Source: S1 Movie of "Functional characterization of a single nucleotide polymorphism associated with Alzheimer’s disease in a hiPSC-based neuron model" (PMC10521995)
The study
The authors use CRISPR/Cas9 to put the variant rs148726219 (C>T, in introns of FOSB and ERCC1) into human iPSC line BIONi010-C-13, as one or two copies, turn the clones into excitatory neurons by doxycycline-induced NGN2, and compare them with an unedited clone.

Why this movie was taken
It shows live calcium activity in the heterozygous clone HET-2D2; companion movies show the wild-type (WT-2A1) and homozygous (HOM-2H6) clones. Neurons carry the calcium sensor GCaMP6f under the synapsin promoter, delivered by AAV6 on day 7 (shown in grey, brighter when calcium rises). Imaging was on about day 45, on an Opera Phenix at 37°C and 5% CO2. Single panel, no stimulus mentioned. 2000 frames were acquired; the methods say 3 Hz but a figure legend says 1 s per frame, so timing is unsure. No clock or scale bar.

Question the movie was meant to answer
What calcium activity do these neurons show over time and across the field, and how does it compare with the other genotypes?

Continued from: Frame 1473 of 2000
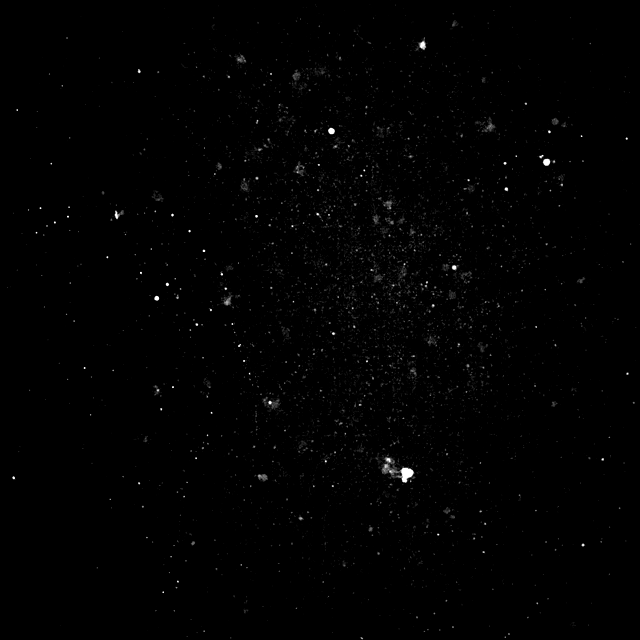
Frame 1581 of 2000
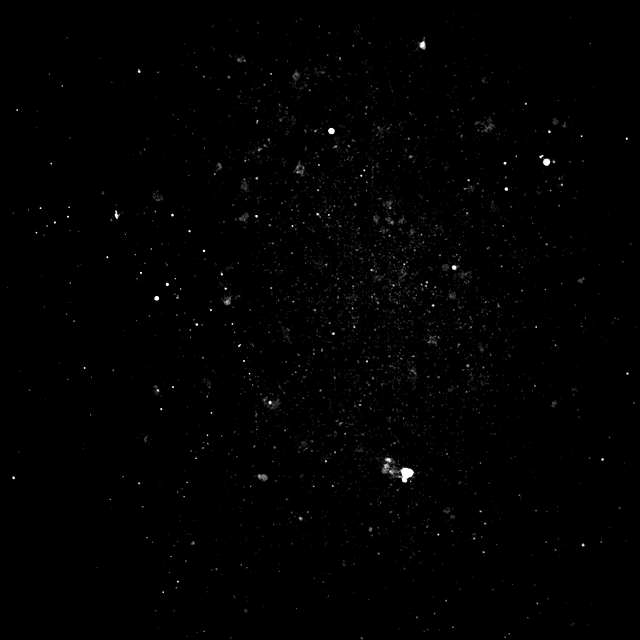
The network bursts four times, at 1477, 1497, 1525 and 1553, after intervals of 44, 20, 28 and 28 file frames, and rests again by 1581. All four span the field. The event at 1497 is the weakest: it builds over two images, only about 58% of responding cells are clearly raised, and the elongated structure is dimmer than the somata. It follows its predecessor by only 20 file frames, so incomplete recovery of transmitter release could have limited recruitment, although it may also have been caught after its peak. The bursts at 1525 and 1553 are stronger, and the second recruits over 90%.

The same population is recruited each time and its activity ends quickly, as expected if synaptic depression and potassium currents stop recurrent excitation. By 1545 cells are near rest after 1525, and the next burst starts from there within a few file frames.

At 1581 the soma left of centre, which joins the shared bursts, is slightly raised while its neighbours stay dim. This is probably independent firing, but a single weak rise does not show whether it will spread.

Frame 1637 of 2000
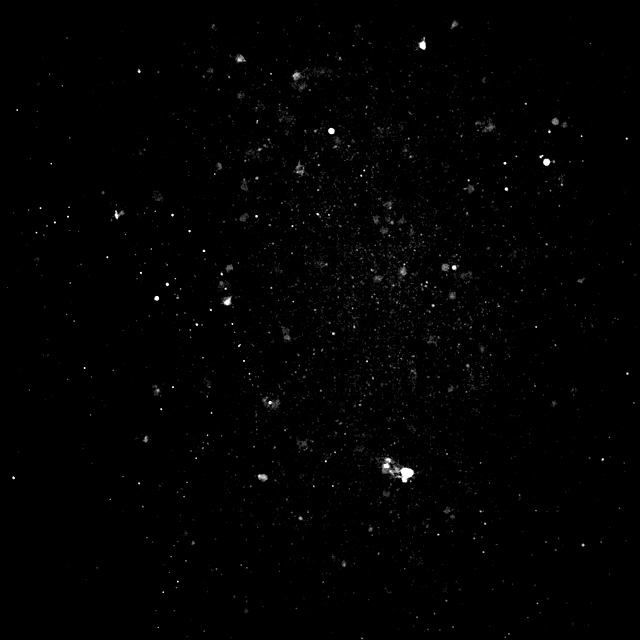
The network continues its run of closely spaced bursts, with full field-wide events at 1585, 1605 and 1633. Intervals of 32, 20 and 28 file frames fall within the range seen in the preceding run, so the pace is steady rather than newly fast. Central neurons, the left-hand group, the neuron beside the saturated spot, edge neurons and processes all light up, with about 86–93% of responding cells taking part. The burst at 1633 is the largest of the three despite the short gap before it.

The modest signals at 1590, 1609 and 1637 are tails: calcium falls to about 15–25% of its peak in the next image and close to baseline within about 8 file frames. Recurrent excitation can therefore restart quickly, probably because each burst leaves only limited synaptic depression and afterhyperpolarization.

The soma left of centre that was raised at 1581 joins all three bursts and is faint by 1637 because its calcium falls quickly. Its solo rise just before 1585 could be chance independent firing or an early start to that burst; most of its earlier solo rises were not followed by one, so it is not shown to be a trigger.

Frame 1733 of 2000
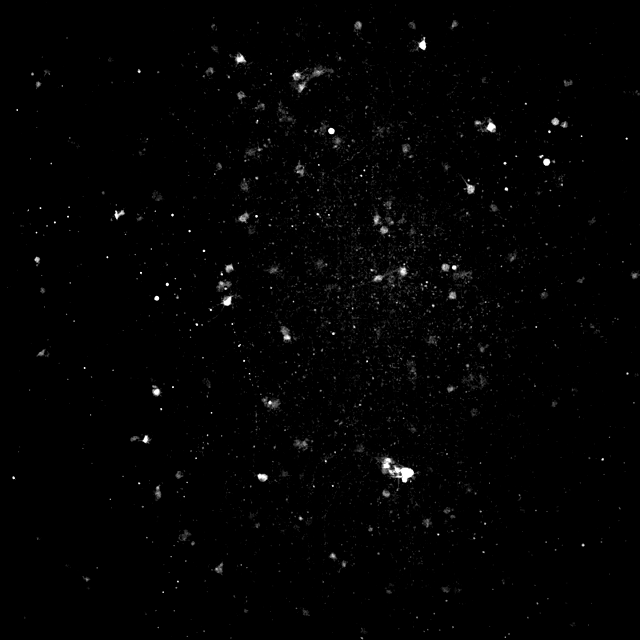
The network recovers and fires three shared bursts of unequal size, at 1677, 1697 and 1733, after intervals of 44, 20 and 36 file frames. The event at 1677 is weak: it builds from 1673, clearly raises about 58% of responding cells and leaves the elongated upper-field structure comparatively dim. At 1697, only 20 file frames later, recruitment is broader, reaching about 83%. A small burst thus does not prevent a larger one soon after, and may even leave more transmitter available for it, though one pair cannot show that. The modest signal at 1701 is the tail of the burst at 1697.

At 1733 edge neurons and the elongated structure light up, and processes fill, including one running between two central somata. Even so, calcium is somewhat lower than in most bursts of the recording, so this is a moderate burst or one caught slightly off its peak.

The upper-right soma flickers between bursts, around 1657, 1685, 1705 and 1717, probably firing independently, and is strongly active in each shared burst. It also leads the partial rise at 1673, but so often fires alone that it is not shown to be a trigger.

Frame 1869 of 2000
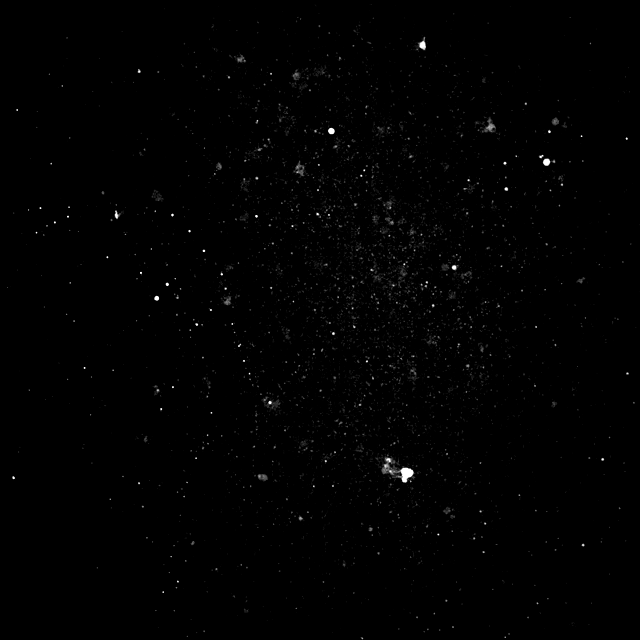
The network keeps bursting, at 1765, 1785, 1825 and 1833, then rests from about 1841 through 1869. Intervals are 32, 20, 40 and only 8 file frames. The quiet views at 1756, 1778 and 1801 fall between bursts. All four events draw on the same population, edge neurons included, as expected from self-terminating recurrent excitation.

The last two form the closest pair in the recording so far. Calcium falls close to rest at 1829 between them, so excitation stops and restarts. Each is smaller than the bursts at 1765 and 1785, with about 61% and 72% of responding cells clearly raised. Partial depletion of transmitter would suit the second, but the first is small after 40 file frames of rest, so the reason is unclear; a burst that stops early may simply leave enough release capacity for another.

Their patterns differ. At 1825 the elongated upper-field structure carries little calcium compared with the somata, whereas at 1833 it is as bright as usual. Because thin processes clear calcium faster than somata, 1825 may have been caught after its peak, though weaker synaptic drive could also explain it.

The upper-right soma keeps flickering between bursts, probably firing independently.

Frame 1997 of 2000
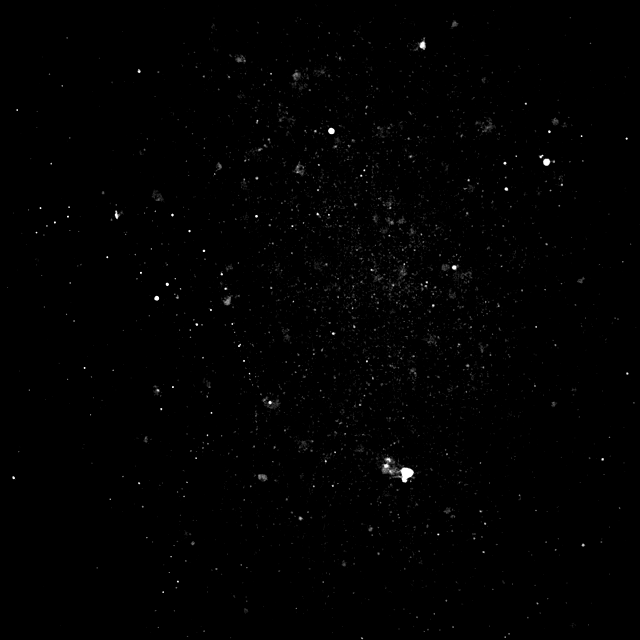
The network fires five more field-wide bursts, at 1873, 1885, 1917, 1957 and 1989, and is settling from the last when the recording ends. The intervals are 40, 12, 32, 40 and 32 file frames. The pair at 1873 and 1885 is close, yet both recruit over 90% of responding cells, so strong bursts can follow each other with little rest. The one at 1957 is smaller, at about 75%. The modest signal at 1890 is the tail of 1885.

The upper-right soma is fully active in every one of these bursts; it looks dim at 1890 only because its calcium has already fallen. Between bursts it flickers again, at about 1929, 1941, 1949, 1965 and 1973, while most neighbours are quiet, which strengthens the case for additional independent firing. The top-edge soma is still raised at 1997 because it clears slowly, or fires on, after the burst at 1989.

Overall, these heterozygous neurons show frequent, irregular, self-ending bursts that recruit almost the whole responding population, plus sparse individual activity. Activity does not run down by the end, although bursts have become somewhat smaller and briefer than at the start. An effect of the variant requires quantified comparison with the other clones.

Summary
These NGN2-induced human neurons behave as a spontaneously active, tightly synchronised network. Spikes admit calcium, GCaMP6f brightens, and pumps and exchangers then clear the load. Recurrent glutamatergic excitation probably spreads each burst: in other NGN2 networks, grown with astrocytes, blocking AMPA receptors abolishes bursts [PMC11067005]. Potassium currents and synaptic depression probably end it; neither was tested here.

From rest at frame 1, the field bursts about 54 times, first at 29 and last at 1989, as at 281, 628, 1066 and 1873. A typical burst recruits over 90% of responding cells, with edge neurons and processes, and is near rest 8–12 file frames later. Modest views such as 149, 585, 1005 and 1393 are tails, and 741 is an onset. Some bursts are smaller, as at 821, 1497, 1677 and 1825. Intervals are irregular, 8–92 file frames with a median of 36; the longest pause runs from 1177 to 1269. Some neurons also fire alone, including a central soma at 1461.

Bursts become more frequent and weaker: 12 in the first quarter and 17 in the last, with peak signal about a quarter lower. Unchanging puncta lose about 8%, so bleaching may explain part of this.

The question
The movie answers the first part well: activity consists of irregular, self-ending, field-wide bursts of much the same neurons, plus sparse individual firing. Burst rate is about 54 per 500 distinct images; a rate per second is unavailable because acquisition speed is uncertain.

Against the companion movies, this field is the most synchronous. Among the 100 most variable spots in each, median pairwise correlation is 0.92 here, 0.68 in HOM-2H6 and 0.43 in WT-2A1, and 95%, 81% and 70% of active samples fall inside events shared by at least half the spots. The other two fields have more such events, 78 each compared with 52 here. HET does not lie between WT and HOM in synchrony, so no simple dose effect of the variant appears. One field per clone cannot separate genotype from cell density, sensor expression or clone; replicate cultures and several clones are needed.

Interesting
First, synchrony and rate go in opposite directions: the HET field bursts less often but almost all at once. Stronger connectivity, or fewer independently active cells, could produce this. Confidence in the difference between these fields is high, in a genotype cause low. Matching cell density, then measuring synapse number and burst statistics across clones, would test it.

Second, an upper-right soma gives about 80 brief transients away from bursts, yet joins every burst. It may be intrinsically excitable and well connected, but most of its flickers recruit no one, so it is not shown to be a trigger. Blocking AMPA and NMDA receptors should remove its bursts but spare its flickers, if those are intrinsic; stimulating it alone would test its influence.

Third, burst size is not predicted by the preceding interval (rank correlation about 0.13 after allowing for the trend with time, p = 0.34), and strong bursts can follow within 12 file frames, as at 1053–1065 and 1873–1885. Simple depletion and refilling of transmitter would predict larger bursts after longer rests, so burst timing may depend more on chance recruitment or slow potassium currents. Confidence is moderate, because peaks are sampled coarsely and bright cells saturate. Faster imaging, with paired optogenetic stimulation at set intervals, would test it.

